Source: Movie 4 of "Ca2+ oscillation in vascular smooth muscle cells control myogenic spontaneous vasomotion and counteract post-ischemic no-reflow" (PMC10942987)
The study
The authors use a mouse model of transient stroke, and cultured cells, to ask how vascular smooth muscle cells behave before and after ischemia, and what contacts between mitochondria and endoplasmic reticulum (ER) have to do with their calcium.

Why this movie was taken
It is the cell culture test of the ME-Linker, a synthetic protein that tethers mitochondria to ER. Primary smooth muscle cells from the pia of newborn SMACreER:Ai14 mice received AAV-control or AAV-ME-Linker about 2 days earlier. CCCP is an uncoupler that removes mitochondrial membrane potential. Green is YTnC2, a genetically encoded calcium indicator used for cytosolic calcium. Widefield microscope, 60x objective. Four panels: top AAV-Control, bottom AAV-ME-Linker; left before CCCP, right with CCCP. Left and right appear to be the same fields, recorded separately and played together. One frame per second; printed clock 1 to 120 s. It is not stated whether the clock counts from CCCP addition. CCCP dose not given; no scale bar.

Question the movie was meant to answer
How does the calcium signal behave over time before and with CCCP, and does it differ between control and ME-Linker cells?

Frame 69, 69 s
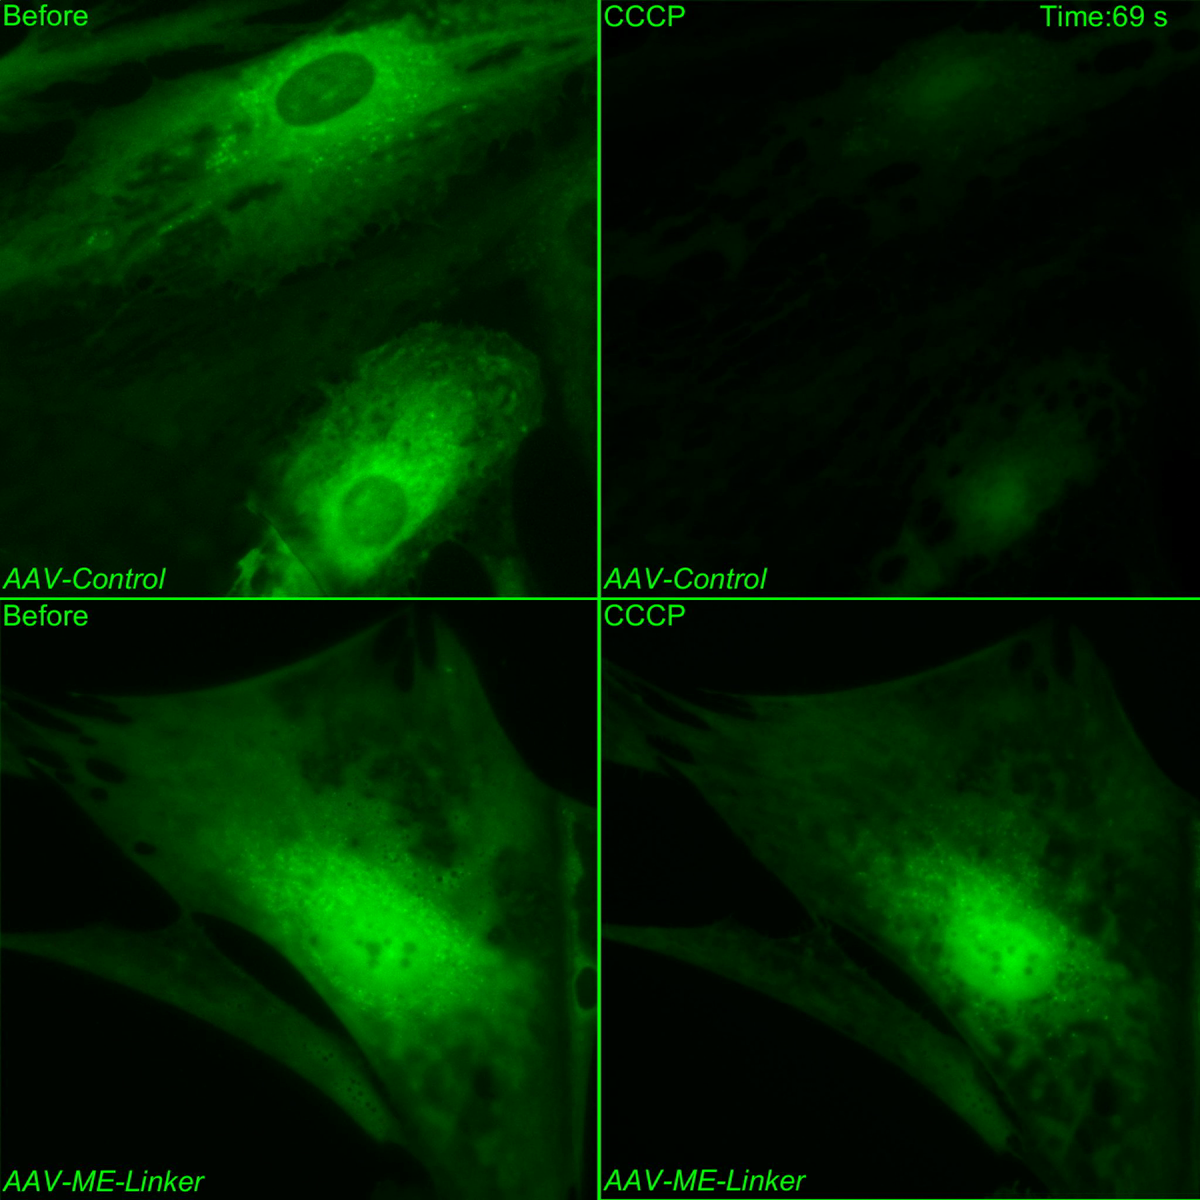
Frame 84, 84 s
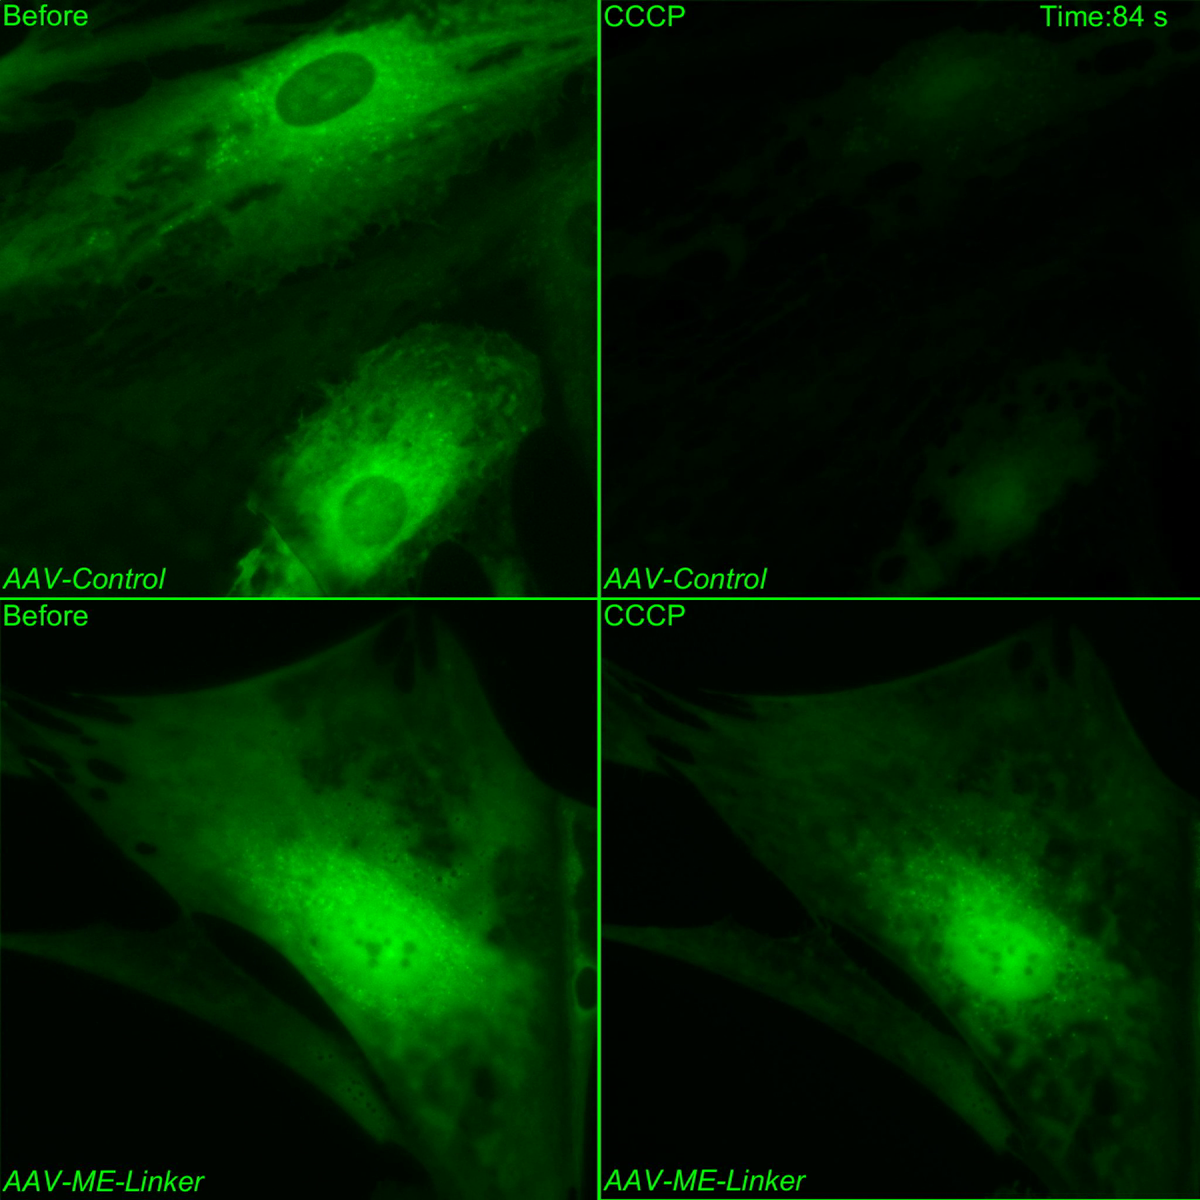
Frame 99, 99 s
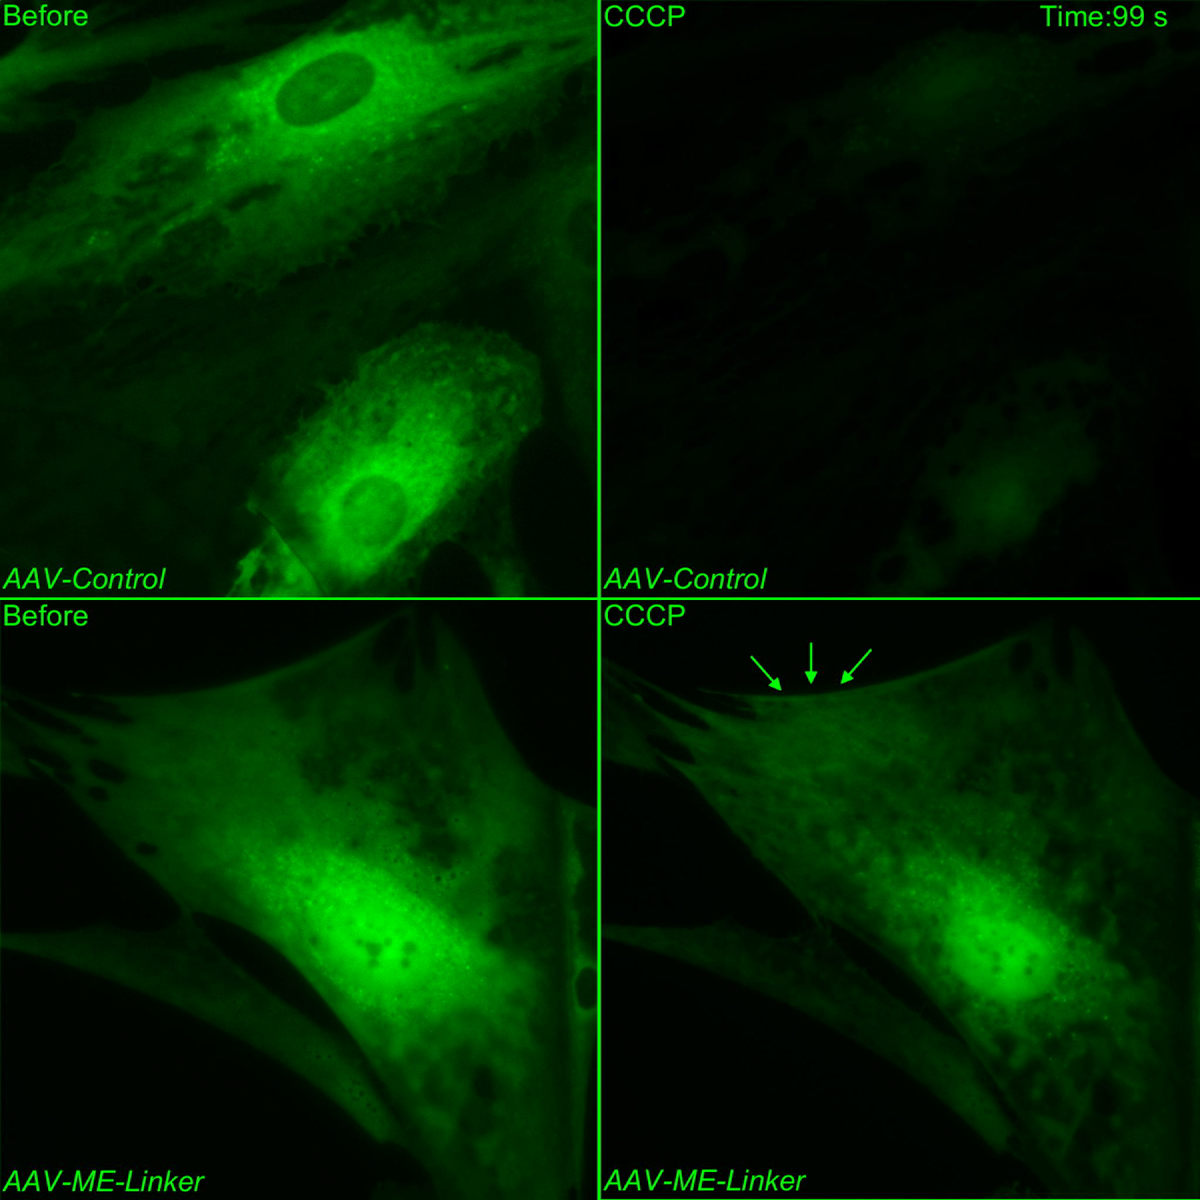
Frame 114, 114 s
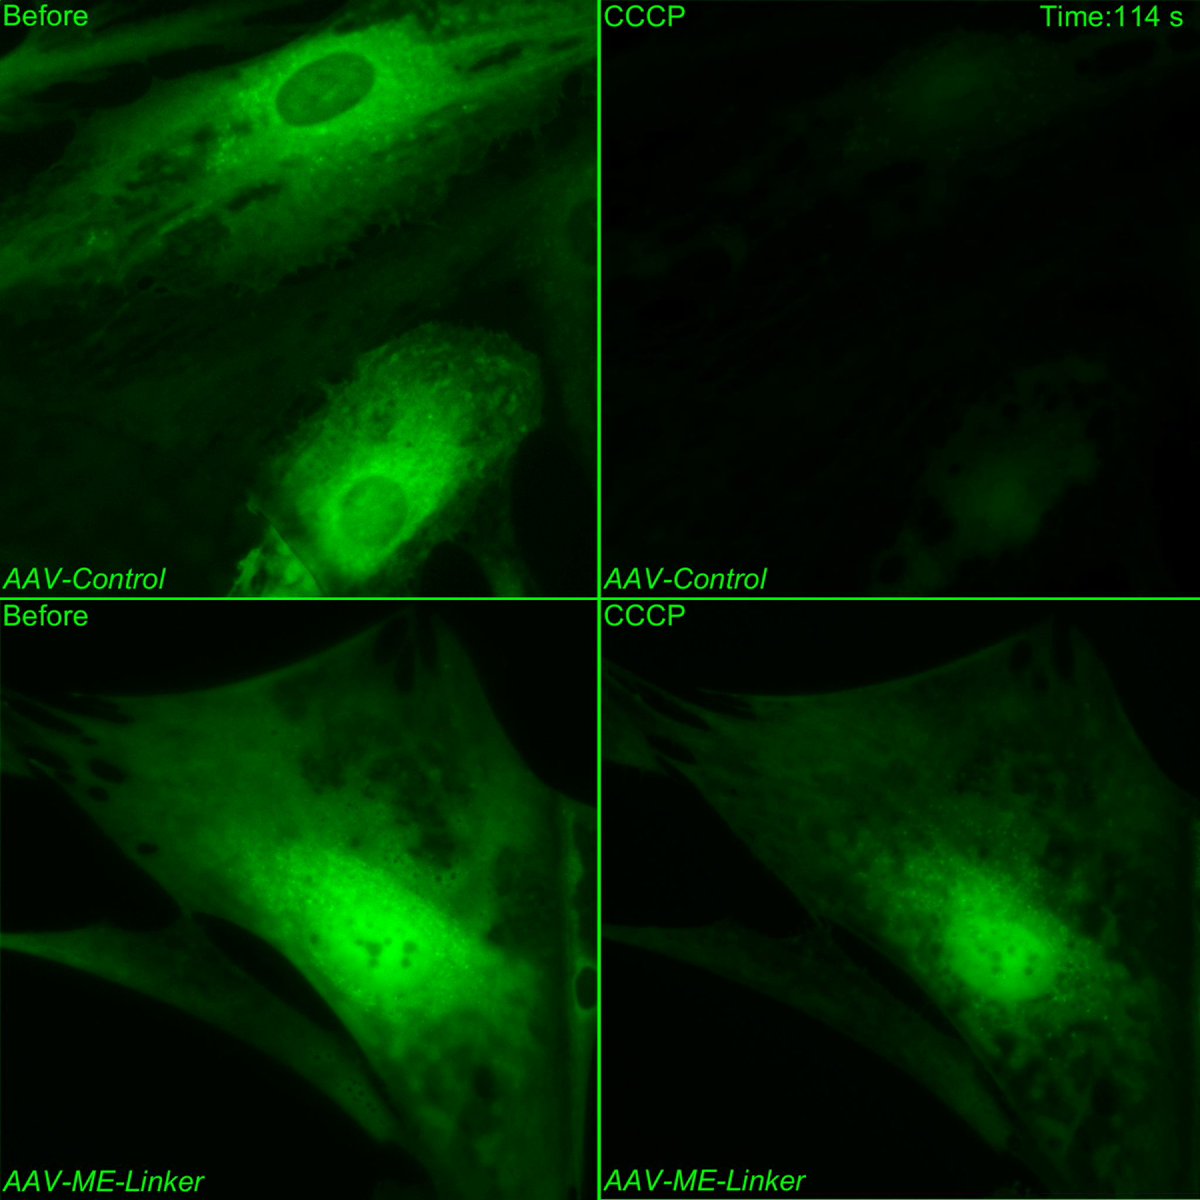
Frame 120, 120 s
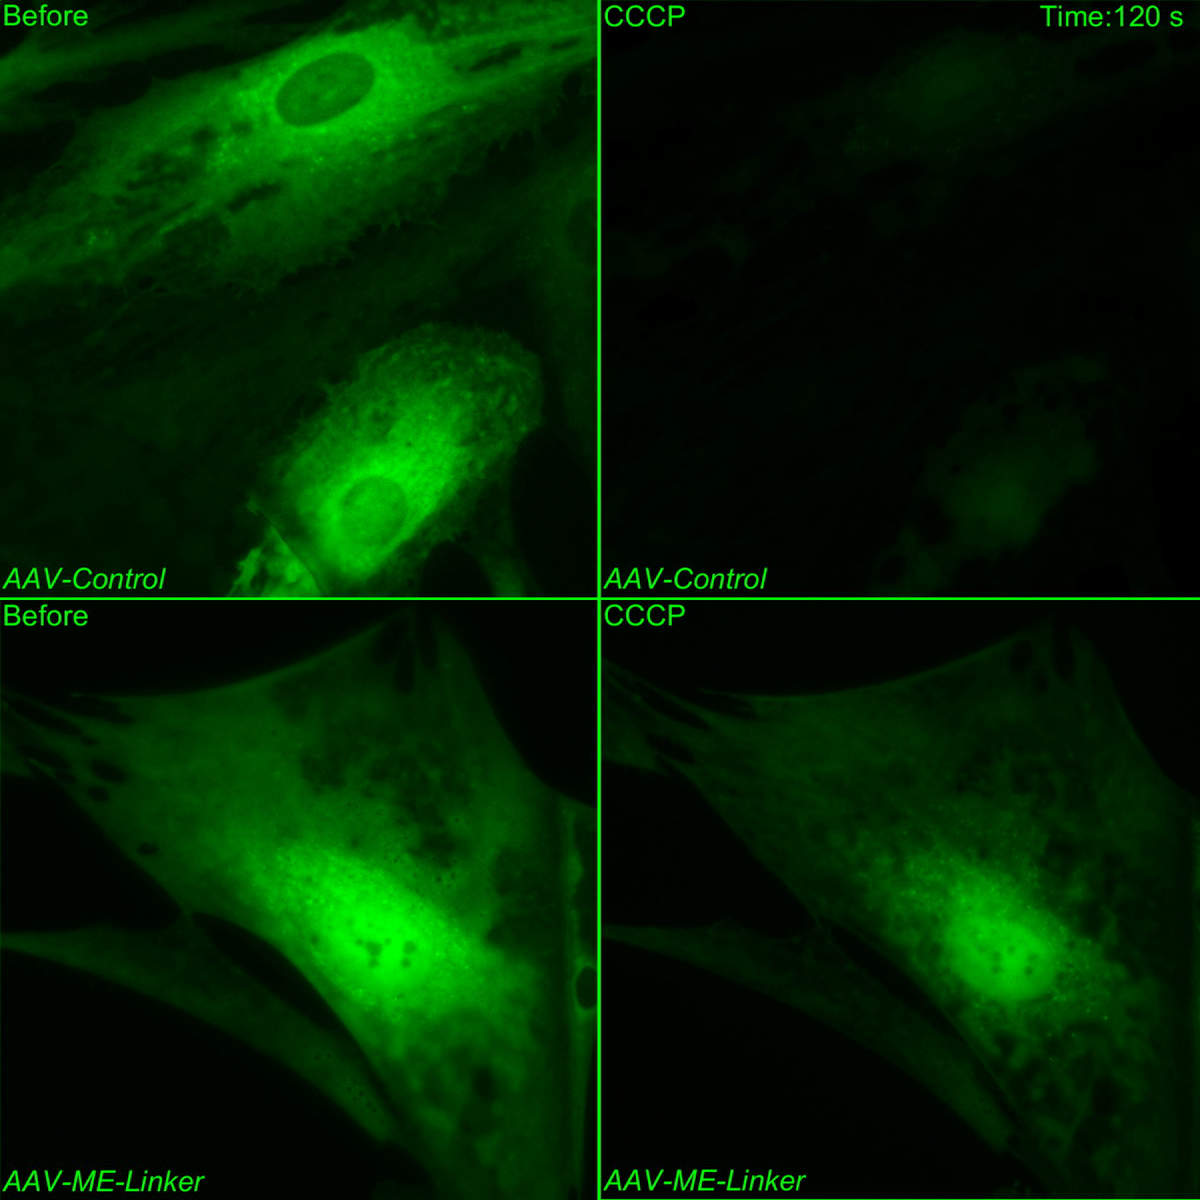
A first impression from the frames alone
A strong, slow calcium rise under the uncoupler, at an edge site that had already risen weakly. Seen: YTnC2 just inside the concave edge brightens from 86 s, nearly doubles by about 94 s, weakens as it reaches inward, and is cleared by about 112 s. The same site rose weakly at 28 to 54 s, and a fade at 14 to 24 s may be the tail of a still earlier event. The outline does not move and the nucleus does not brighten. Known: an effective protonophore dose removes the drive for mitochondrial calcium uptake and lowers ATP. Inference: this cell keeps a usable calcium source and working pumps, and the source has a fixed place. The edge is a concave arc between attachment points, so tension-gated entry there is as plausible as release from ER held by the linker. The second event is larger than the first, which could mean growing store load, failing local buffering or increasing membrane entry.

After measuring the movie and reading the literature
One edge spot keeps firing calcium under uncoupler
In the one tethered smooth muscle cell filmed under an uncoupler, calcium at a small spot on a curved edge repeatedly rose and dipped and once produced a rise of about 13 seconds that spread inward and died out, but the same cell had made a similar slow edge event at another spot before the drug.

What cannot be settled comes first: the movie holds one tethered main cell under CCCP and one large event, with no blockers, no potential dye and no reference colour. Cause is untested.

The event itself is real. Just inside the concave edge the indicator doubles between 84 and 93 s, stays above half-maximum for about 13 s (9-11 s with a rolling baseline), and is near its earlier level by 112 s. It moves inward at roughly 5 um/s, keeps its size for about 13 um, then shrinks; the perinuclear core changes by 2%. Outline and registration hold still.

The first reader's history is right but too simple. The site is raised for 14 s, falls by 24 s, is up again at 30-54 s, then dips and recovers near 58 and 74 s before the large rise. Searching the cell without choosing frames, the strongest quick change lies at this site in 7 of 8 frames above 10%, 14 of 22 above 8% and 26 of 50 above 6%. It is the dominant site, not the only possible one.

Does this need the uncoupler? The same cell, before CCCP, made a flat-topped +79% event of similar duration at another attachment corner, also after a weaker rise. That speaks against drug dependence. In the other direction, the concave-edge site was almost silent before CCCP, with one 5% blip, and the later event covered more area. One event against one decides nothing. In the CCCP control field no such event occurs, and a pasted copy would have been found, though small ones could be missed. This agrees with, but does not add to, the authors' counted cells.

Mechanism stays open. Store release fits a site with variable output; tension-gated entry fits its place on the edge. Diffusion with an assumed saturating sensor fits the spread adequately, so a self-propagating wave is not shown. Removal of calcium implies some working clearance; whether CCCP was effective in this cell was not measured.

The paper already shows the event, by arrows and as a bright band after weaker ones in the Fig. 4k kymograph, whose drawn line lies inward of the origin. I found no comment on origin, edge position or failing spread. The nearest opened work, in endothelium, describes fixed sites with variable events, mostly abolished by CCCP; failing waves are known in cultured smooth muscle, edge flickers through Piezo1 elsewhere. What remains new is one cell of a familiar kind. The useful test is mapping sites in many cells, both groups, before and after CCCP, then in calcium-free medium and with IP3-receptor or Piezo block.

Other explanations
No rival mechanism is tested by the movie; percentages are judgements.
1. Tension-gated entry (Piezo1-like) as trigger, ~30%. For: concave edge between attachments, flicker and dips; Piezo1 flickers enriched at edges and corners (PMC6685976). Against: a 9-13 s, ~35 um event is far larger than a flicker; no traction or blocker data.
2. Store release (IP3/ryanodine) as trigger, with or without linker, ~45%. For: fixed sites with varied event size (PMC6341391); ~5 um/s lies within the 2-30 um/s quoted for smooth muscle (PMC3567057); in Fig. S8, 2-APB strongly reduced oscillation in the authors' primary cells, though 2-APB is not selective, its baseline also collapsed, and no CCCP or linker was used. Against: purely passive spread is not excluded: linear diffusion gives R2 0.86 with wrong half-times, but with sensor saturation set near the observed peak R2 0.90 and matching half-times, D ~20 um2/s; that saturation level is an assumption.
Remaining ~25%: mixed or other.
3. CCCP widening events by lost mitochondrial uptake or mitochondrial release (can coexist with 1 or 2), ~20%. FCCP increases waves in cardiomyocytes (PMC3857829).
4. Movement, focus, thickness, lamp: <3%; no reference channel.
5. Local pH effect on sensor: <5%; YTnC2 pKa 5.79 (measured for YTnC2, not YTnC2-5). The global fade (control to 0.16 of start) may mix calcium, bleaching and sensor change, as a referee said.
6. Slow YTnC2-5 (2.7-fold slower unbinding than YTnC2): 1-3 s steps are resolved, so not the main cause of the duration.
7. Growing store load or failing buffering: unsupported; elevations and dips show no monotonic growth.

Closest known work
Nearest: PMC6341391 (opened, passages): endothelium; single fixed sites repeatedly give events of different amplitude and spread, store-derived; CCCP cut site density from 35 to 3 per min per mm2. Same: fixed site, variable output. Left as new: one linker-bearing smooth muscle cell in which such a site is active under CCCP.
PMC10942987 (opened, source): same event plotted and arrowed; origin not analysed.
PMC3567057 (opened, passages): cultured vascular smooth muscle, endothelin waves slow and fail with distance; usually perinuclear origin, SR sensor, no uncoupler.
PMC6685976 (opened, passages): Piezo1 flickers at edges and corners; small, other cells.
PMC12126603 (opened, passages; commentary): CCCP inhibited calcium oscillations in high-K+ vascular smooth muscle tissue; no linker.
PMC3857829 (opened, passages): low FCCP increased waves in cardiomyocytes.
PMC10626279 (opened, passages): YTnC2 and YTnC2-5 properties.

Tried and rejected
Drift, focus, edge motion, saturation, duplicate frames: no explanation. Control-panel blindness to a large event: rejected by injection; to a small event: not rejected. Linear diffusion: poor half-times; saturating diffusion adequate, so 'proven regenerative wave' dropped. 'Only two events, growing': rejected. 'Behaviour needs CCCP': spoken against by the pre-drug corner event. Co-location from hand-picked steps: partly circular, so repeated without selection; narrowed from 'one fixed source' to 'dominant site'. The before-panel half of a check is uninformative because the active neighbour was not masked out. One centroid in a check (85->87) was corrupted by the appearing arrows and discarded; other a check centroids, at coarser smoothing, scatter more (y 97-127 for the others near onset and decay, 150 for the expanding 88->91 ring).

